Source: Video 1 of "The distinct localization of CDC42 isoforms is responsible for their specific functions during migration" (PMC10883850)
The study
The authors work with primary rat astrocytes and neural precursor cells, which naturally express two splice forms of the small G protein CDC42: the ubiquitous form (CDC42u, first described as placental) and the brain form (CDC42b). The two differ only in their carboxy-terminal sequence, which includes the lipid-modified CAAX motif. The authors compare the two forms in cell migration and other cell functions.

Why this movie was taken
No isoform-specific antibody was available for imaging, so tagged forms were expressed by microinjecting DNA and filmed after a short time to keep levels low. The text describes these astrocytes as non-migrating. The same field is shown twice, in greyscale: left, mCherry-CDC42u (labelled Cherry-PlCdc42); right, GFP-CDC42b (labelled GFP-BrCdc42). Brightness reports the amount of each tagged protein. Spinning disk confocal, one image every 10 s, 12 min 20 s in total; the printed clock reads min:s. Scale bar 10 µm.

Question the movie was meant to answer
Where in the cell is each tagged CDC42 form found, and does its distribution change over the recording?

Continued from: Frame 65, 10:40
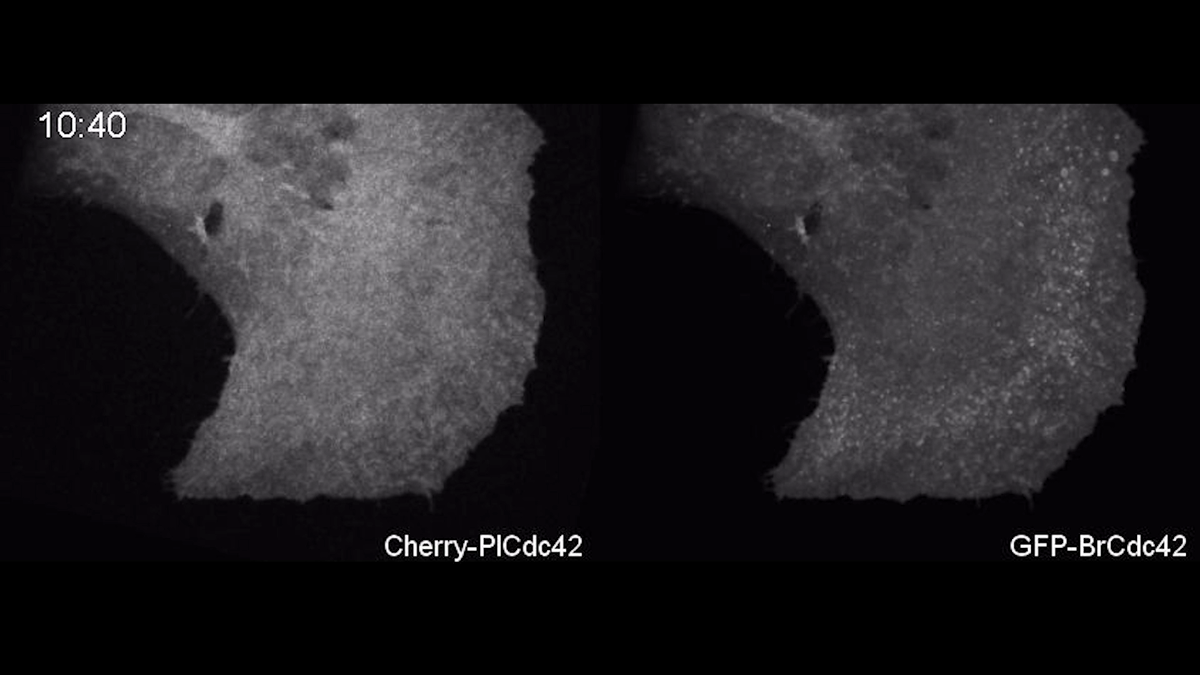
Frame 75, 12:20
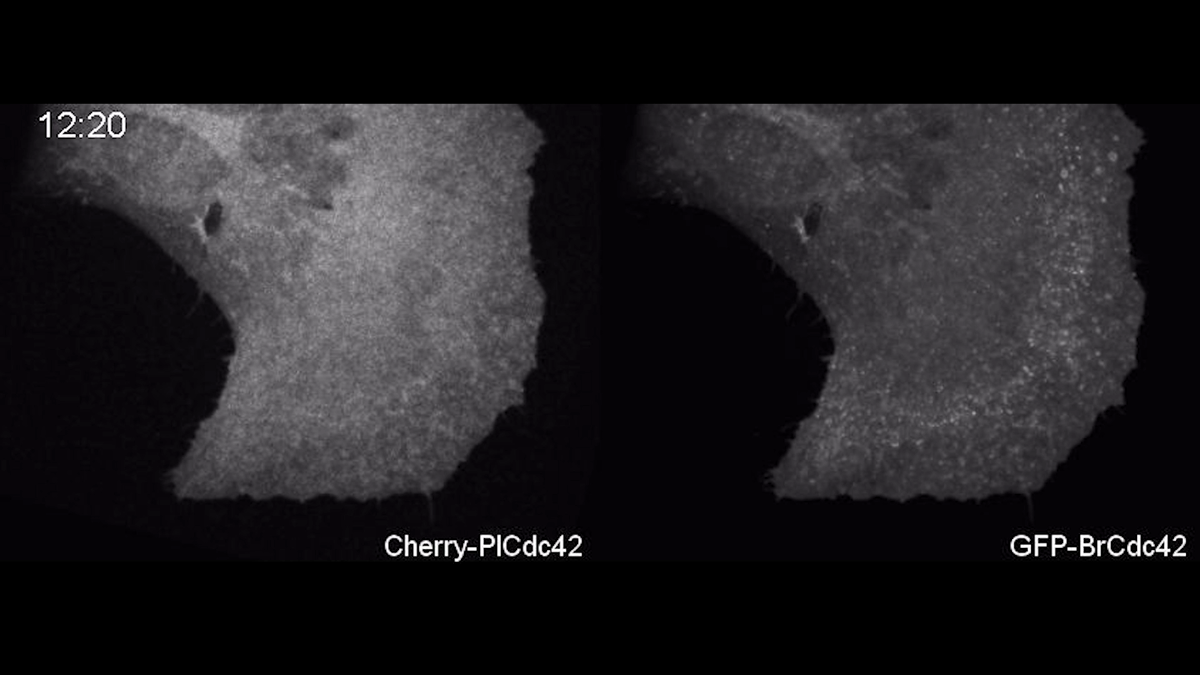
The astrocyte ends the recording in the same steady state: its margins have not advanced, CDC42u is still mostly diffuse, and CDC42b still marks puncta banded behind the free edge. Over twelve minutes, the two forms therefore keep different distributions without net redistribution. This fits a larger soluble CDC42u pool and stronger membrane retention of CDC42b, although the movie does not test lipid modification or GTP loading.

Membrane changes remain local. The projection beside the oval gap is down to about half a micrometre, leaving a short, branched-looking stub on the rim. The first spike at the lower free edge lengthens steadily in both signals until it is about as long as at the start, which favours filopodial growth over tilting into the confocal plane. The smaller rounded CDC42b body near the upper free edge moves another half micrometre or so inward, as a vesicle leaving the margin would.

The CDC42b puncta still hold their band at unchanged contrast. CDC42u follows the same arc, on average about 9% above its surroundings at the puncta against 36% for CDC42b. A small CDC42u pool therefore probably shares those membranes.

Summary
CDC42 is a GTPase switch that works mainly on membranes, and its lipid-modified tail helps decide which ones it joins. In other work, RhoGDI can keep CDC42u soluble, whereas palmitoylation can hold CDC42b on membranes (PMC9868626). This astrocyte fits that scheme without testing it. From 00:00 to 12:20, CDC42u stays mostly a cytoplasmic haze, while CDC42b has a weaker haze plus about 200 puncta, probably vesicles, in an arc 4 to 9 µm behind the broad free edge. About four in five puncta can be matched from one image to the next. Most move less than 0.1 µm in 10 s, with no net drift toward the edge or the centre, so the arc is a nearly stationary population.

The cell does not migrate, and its edge stays within about half a micrometre, but its membranes are not still. Beside the oval gap, a projection carrying both forms appears after about 01:20, grows to 2 µm by 04:40, holds until about 06:20 and shrinks to half a micrometre by 12:20. It is one slow extension and withdrawal. Faster changes in CDC42u, as at 08:20, are absent from CDC42b and are probably noise. The lower spike shortens by about 1.6 µm over nine minutes and then regrows, while a second spike nearby grows from about 03:00, peaks near 06:30 and fades. Near the upper free edge, irregular CDC42b patches round up into vesicle-like bodies.

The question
CDC42u is mainly diffuse, with signal in spikes, the gap rim, a rod-like structure and short standing streaks. CDC42b is also diffuse but is concentrated on puncta behind the free edge, and shares the rim, spikes, rod and streaks. Both brighten beside the nucleus, perhaps at the Golgi. CDC42u is not absent from the puncta: it rises there by about 9%, against 36% for CDC42b. Signal leaking between channels is an unlikely cause, because the largest CDC42b vesicle is dark in CDC42u. Neither form is redistributed across the cell.

The movie answers the question clearly for this one cell's broad pattern. It answers only partly at the compartment level, because there is no organelle or plasma membrane marker, fast vesicles could be missed at 10 s intervals, and GTP loading is not reported. Tags and expression levels differ, but in the study's other recordings GFP-CDC42u is still mainly cytosolic and mCherry-CDC42b still marks vesicles, so the tags alone are unlikely to cause the contrast.

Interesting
Two bodies near the upper free edge start as irregular patches and round up to 0.8 to 1 µm by about 05:00 to 07:00, and a third is ring-like from the start. Their centres exclude CDC42u, and CDC42u makes a faint ring around the outermost. One moves over 1 µm inward after 08:30. I am fairly sure they are vesicles, and less sure that they are macropinosomes. Dextran uptake with Rab5 and Rab7 markers, in z-stacks, would test this.

The arc of puncta barely moves for twelve minutes. It could mark where actin, microtubules or a change in cell thickness hold vesicles. I am confident of the arc and its stillness, not its cause. Latrunculin, nocodazole and a membrane dye would help.

The projection beside the gap lasts about eleven minutes while the outer margins hold, perhaps an actin-rich fold or filopodium on the cell surface. I am moderately sure, since height changes could contribute. Faster z-stacks with LifeAct and an Arp2/3 inhibitor would tell.

